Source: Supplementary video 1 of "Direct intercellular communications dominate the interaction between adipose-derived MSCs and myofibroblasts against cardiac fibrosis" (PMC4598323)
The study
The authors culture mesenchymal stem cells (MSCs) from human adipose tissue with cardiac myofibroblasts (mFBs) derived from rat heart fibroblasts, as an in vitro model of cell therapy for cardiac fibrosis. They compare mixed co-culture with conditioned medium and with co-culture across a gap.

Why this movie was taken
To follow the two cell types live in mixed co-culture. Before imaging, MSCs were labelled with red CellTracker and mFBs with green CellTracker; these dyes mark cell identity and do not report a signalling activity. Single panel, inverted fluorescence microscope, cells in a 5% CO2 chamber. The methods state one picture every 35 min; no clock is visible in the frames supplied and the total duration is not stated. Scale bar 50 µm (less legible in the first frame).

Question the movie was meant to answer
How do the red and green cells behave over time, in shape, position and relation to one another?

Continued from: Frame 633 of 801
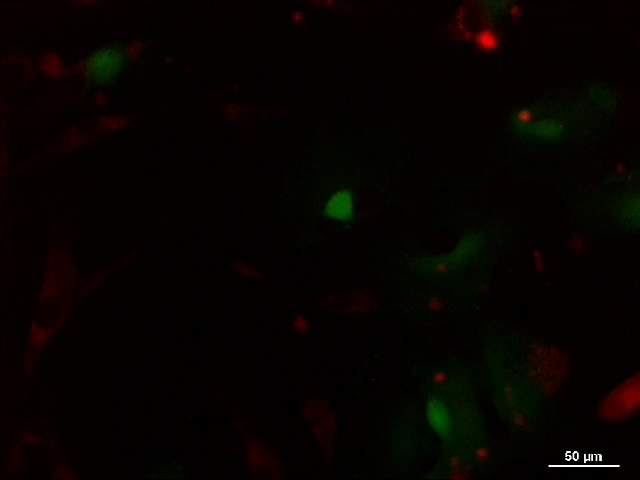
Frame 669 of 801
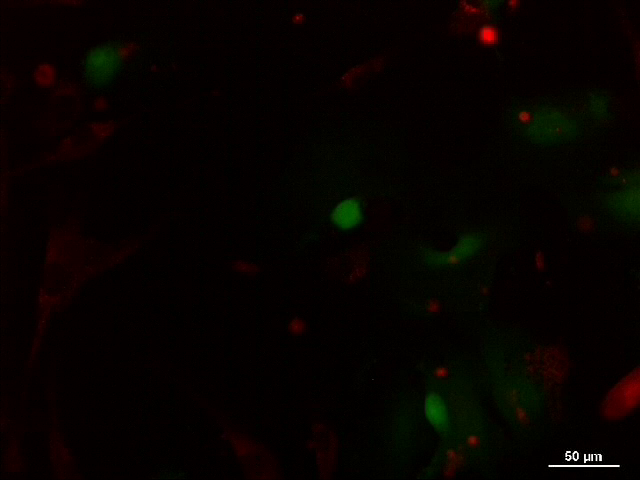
The MSCs still differ sharply from the mFBs in speed. The upper daughter of the divided MSC, traced through successive images, migrates about 85 µm in two steps, more than 1 µm per minute, skirting the edge of the central mFB's thin sheet. The lower daughter rounds, then moves about 25 µm toward the central mFB, while that mFB's bright centre shifts about 7 µm toward it and rounds further. A gap remains between their labelled bodies, but phase contrast shows the MSC already meeting the mFB's spread margin. Whether it was attracted or arrived by chance is open. The left MSC spreads into a triangle with a thinner rear, probably as its front lamella widens.

The upper mFB's dense body disperses early into a broader, diffuse area, and phase contrast shows it flattening too, so the gathering was a reversible contraction.

On the large mFB, one particle moves about 10 µm with the dense crescent of cytoplasm while the other barely shifts, widening their spacing to about 37 µm. They are evidently held separately, inside or on the surface. The clumps stay in the seam beside the paired mFB, and the granular MSC material stays within it without wider dye mixing, so fusion stays unsupported.

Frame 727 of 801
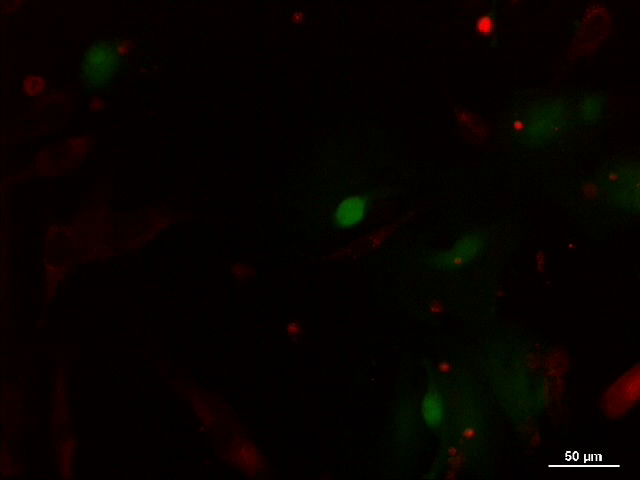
The MSCs keep travelling, but one settles along an mFB. The lower daughter MSC, between the central and large mFBs, stretches early from a rounded shape into a spindle about 65 µm long. A gap separates its dye from the bright centres, but phase contrast shows it lying along the lower border of the central mFB's thin sheet, so this is sustained side contact, perhaps contact guidance along the edge. The central mFB's thick centre later puts out a thin process, but not toward that MSC. The upper daughter covers about 85 µm in successive steps and shortens near the upper mFB, its dye still short of that cell's bright part.

At left, the broad MSC extends one arm while its rear retracts about 30 µm, probably through coordinated actin protrusion and adhesion release.

Near the top, the MSC beside the bright body disappears early while the body stays, so the attachment I inferred was not lasting.

The large mFB's crescent becomes less concave. Its particles stay about 38 µm apart, leaving uptake unproven. A clump in the seam beside the paired mFB shifts further along it. The granular MSC material inside that mFB's outline spreads into a ragged strip without blending through the cell.

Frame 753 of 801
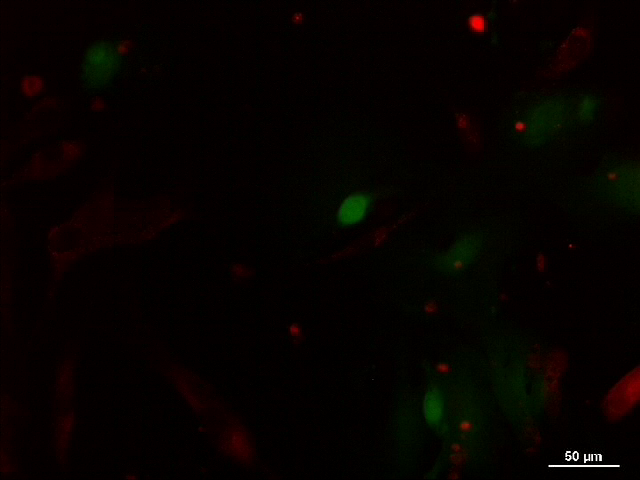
The MSCs are still exploring, but by shifting their fronts and rears rather than travelling far. The broad left MSC loses roughly 20 µm more of its thin rear while its opposite arm stays extended, probably as rear adhesions release. The lower spindle MSC pushes its upper tip about 25 µm toward that cell, with its body following by 10–15 µm. Their labelled bodies remain well apart, so any cue between them is a guess. The upper-right MSC narrows and shifts about 15–20 µm toward the upper mFB, while the smaller MSC beside that mFB only narrows and turns. The spindle MSC along the central mFB stays in place, so that side contact persists.

The mFBs hold their places. The large one's bright crescent loses an arm and becomes a fainter oval, but its thin sheet stays spread around it, so cytoplasm has redistributed rather than the cell shrinking. Its particles stay about 37 µm apart, so uptake remains unproven. The MSC-labelled body beside the right-edge mFB disappears; phase contrast shows it as a refractile ball that had been drifting along that edge, so it was probably never firmly held and floated off. A dark slit in the paired mFB's dye again matches the MSC strip once the images are aligned, so the mFB is displaced there by MSC material rather than torn.

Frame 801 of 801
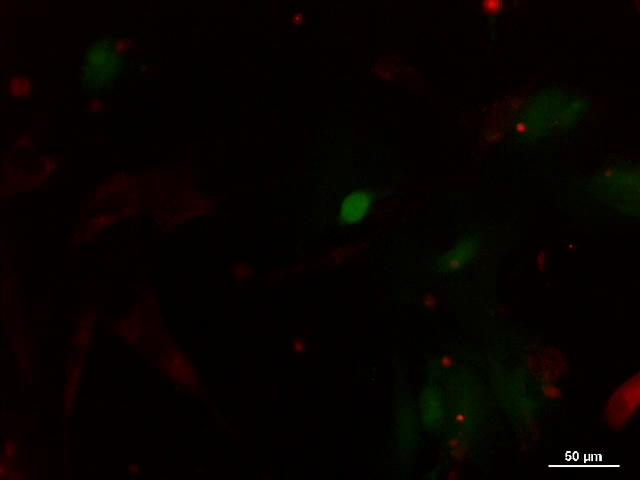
The MSCs resume full migration and end the movie much as they began it, moving among mFBs that hold their places. The lower spindle MSC carries its body about 65–70 µm, mostly after a slow start, and fans its front into a broad triangle with a thin tail behind, as expected for a spreading actin lamella with lagging rear release. The left MSC draws in its lower process and shifts up too, so pursuit is not shown; phase contrast shows a fine process from its group reaching the margin of the upper-left mFB, a contact the dye barely reveals.

The upper-right MSC reaches the upper mFB early, passes along or over its edge, and emerges granular at the other side without visible dye transfer, while the smaller MSC there leaves by about 65 µm. The central spindle MSC slides back along the edge of the central mFB's sheet, trailing off from its bright centre.

The large mFB's bright part condenses slightly within its faint sheet; its particles, now about 32 µm apart, remain over it. The compact mFB body's dye fades and rounds, though phase contrast still shows a raised cell. The paired mFB ends with granular MSC material and one brighter clump within its outline. The movie shows repeated contact but no whole-cell fusion; engulfment of that MSC is likely but not proven.

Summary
Two mesenchymal populations share one dish: anchored, contractile mFBs and migratory MSCs. Their CellTracker dyes record origin, so the movie reports shape, motility and contact, not activation. A new image arrives every 20 frames, 35 min apart by the clock of the companion phase-contrast movie of this field, so the 801 frames span about 23 h.

From frame 47 to 801 the MSCs elongate and travel: they extend a front, carry the body along, release a tail and change partners, the fastest exceeding 1 µm per minute. Actin protrusion and actomyosin contraction probably drive these cycles. One MSC rounds at frame 481, is two cells by 501, and its daughters are almost 100 µm apart by 573.

Most mFBs stay near their places. Their bright parts change, rounding at upper left by 429 and forming a crescent then an oval in the large mFB, but these are thick centres of wide, faint sheets that stay spread. The upper mFB gathers at 633 and relaxes by 669. The mFB image is displaced about 16 µm from the MSC image, so apparent gaps and overlaps must be read after alignment. Aligned, the MSC of the lasting pair lies within its mFB's outline, in a gap in the mFB's dye, and turns granular by 609.

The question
The movie answers much of it. MSCs are the mobile, changeable cells and mFBs largely remain in place (compare frames 1, 247, 429 and 801). Dye alone understates contact, because MSC processes and mFB margins are thin. Phase contrast shows one MSC holding a fine process between two mFBs from frame 141 to 321, at least five hours, and releasing it by 341. Other MSCs touch the central mFB by 247–273, reach the upper-left mFB by 381–429, and lie along the central mFB from 727. So contact is repeated and can last hours, although bodies usually move on; sustained attraction is not shown. Whole-cell fusion is not seen, since the dyes do not blend. No depth information and no single-cell-type control leave uptake, and any influence of MSCs on mFB shape, unresolved.

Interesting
First, one MSC seems to sit inside an mFB for the whole movie. MSC dye fills a hole in mFB dye from frame 1, most exactly near 361, and breaks into granules after 581. Engulfment and digestion would explain this; an MSC lodged on or under the mFB could too. I am confident of the nesting, moderately of uptake. In other work, myofibroblasts clear dead cells in infarcts (PMC7373612), many normal tissue cells can phagocytose (PMC6695441), and MSCs can enter cell-in-cell pairs (PMC5101832). Confocal stacks with membrane and lysosome markers would test it.

Second, the thin MSC processes on mFBs could be tunnelling nanotubes, contact sensors or mere retraction fibres. They are often stretched behind or between anchored ends, which leaves the last possible, and no dye is seen passing. Actin, membrane and mitochondrial labels, with cutting of the threads, would separate these. MSCs and cardiomyocytes are reported to use several contact modes, nanotubes included (PMC3572044).

Third, two MSC-derived particles stay over the large mFB from frame 93 to 801 while their spacing changes from about 10 µm at 247 to 38 µm at 727 and 32 µm at 801. They could be engulfed apoptotic bodies or surface-bound debris. Persistence is fairly certain; uptake is not, and phagocytosis inhibitors would help.

